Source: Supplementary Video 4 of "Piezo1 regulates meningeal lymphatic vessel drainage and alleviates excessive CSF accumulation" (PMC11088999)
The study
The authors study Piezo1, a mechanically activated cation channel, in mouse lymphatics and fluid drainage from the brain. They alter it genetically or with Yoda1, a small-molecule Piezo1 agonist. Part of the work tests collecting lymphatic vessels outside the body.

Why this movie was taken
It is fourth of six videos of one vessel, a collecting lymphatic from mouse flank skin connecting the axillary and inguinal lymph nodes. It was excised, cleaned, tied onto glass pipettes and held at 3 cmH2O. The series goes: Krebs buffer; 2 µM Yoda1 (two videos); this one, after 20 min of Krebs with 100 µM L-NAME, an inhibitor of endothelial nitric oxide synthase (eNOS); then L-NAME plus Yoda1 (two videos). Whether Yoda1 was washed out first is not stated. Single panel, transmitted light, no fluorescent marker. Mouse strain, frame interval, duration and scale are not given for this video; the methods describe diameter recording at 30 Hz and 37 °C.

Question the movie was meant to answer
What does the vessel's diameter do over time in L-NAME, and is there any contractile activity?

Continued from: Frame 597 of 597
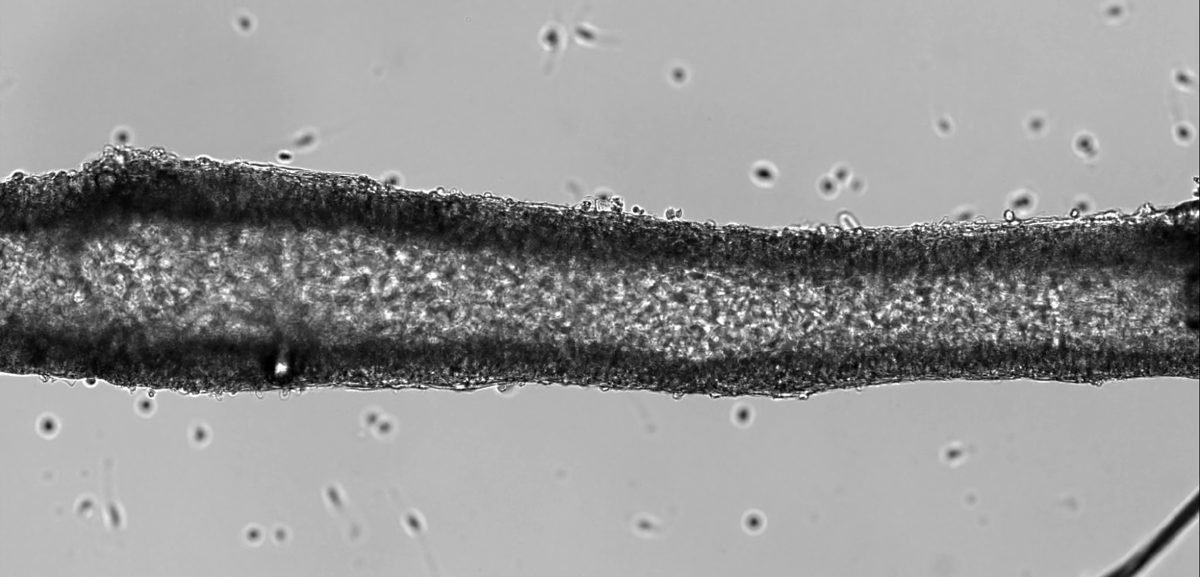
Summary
Lymphatic muscle in the wall squeezes and refills this vessel in repeated pump cycles under L-NAME. In other work, such beats come from pacemaker action potentials that admit calcium and spread through gap junctions. Fully filled at frame 1, the broad half loses about 8-9% of its outer diameter by frame 9 and has largely refilled by frame 13. The narrow stretch squeezes just as deeply but about four frames earlier, so it is already wide again when the broad half is tight.

The narrow end beats 48 or 49 times and the broad half 47, roughly one beat every 13 frames at first. From about frame 175 beats quicken, reaching about 9.5 frames at the narrow end, while the broad half responds later and more weakly. The squeeze that begins near frame 258 fails to reach the broad half, which refills until frame 265. The whole vessel then contracts almost together, the delay builds up again, and the interval slowly returns to about 13 frames. Filled and squeezed diameters end only about 1% below where they began.

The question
The movie clearly shows contractile activity: diameter oscillates throughout the L-NAME recording around a nearly steady level. Frames 1, 9 and 13 show one squeeze and its refilling, and frame 597 shows the broad half squeezed again. Beating therefore does not need continuing eNOS activity, provided the block is effective.

The other recordings of this vessel suggest what L-NAME did. In Krebs it beats 45 times in a clip of the same length, with the same wandering interval, and is about 3-6% wider when filled. In Yoda1 it is wider still and beats only about 13 times. In L-NAME none of that slowing remains, so residual Yoda1 has no obvious effect, and tone may be modestly higher than in Krebs with little change in rate. When Yoda1 is added on top of L-NAME, the beats stay frequent and the vessel stays narrow, as expected if Yoda1 acts through eNOS. This is one vessel tested in a fixed order, compared at what looks like the same magnification. If the clip lasts about two minutes, like the Krebs one, the rate is roughly 23 per minute; diameters in micrometres are unavailable.

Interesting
First, the delay into the broad half lengthens, one beat is dropped, and the delay resets. I am confident of this sequence, provided the video frames are evenly spaced. It resembles conduction failing into muscle that has not recovered, but two loosely coupled pacemakers slipping by a cycle would look similar. The Krebs clip quickens too without dropping a beat. Membrane potential and calcium recordings at both ends, repeated across vessels, would test it.

Second, the contraction runs from the narrow end toward the broad half in a graded order, in Krebs as well as in L-NAME, so L-NAME did not create it. In Yoda1, where beats are widely spaced, the two ends contract within about one frame of each other, as they do here after the pause. The delay therefore probably depends on how recently the muscle fired. It also seems long for electrical conduction, reported at about 10 mm/s (PMC12148206), so slowed conduction or fluid shifting between segments probably contributes. Pacing at different rates with calcium imaging would separate them.

Third, the dark spot on the broad half's wall is permanent; only its bright centre changes, flaring with each squeeze. It lies at the end of a leaflet-like edge that is clearest in the Yoda1 and Krebs recordings, so it is probably a valve attachment. I am confident that it is fixed, less so of its identity. Focusing through it, or staining valve endothelium for PROX1, would tell.

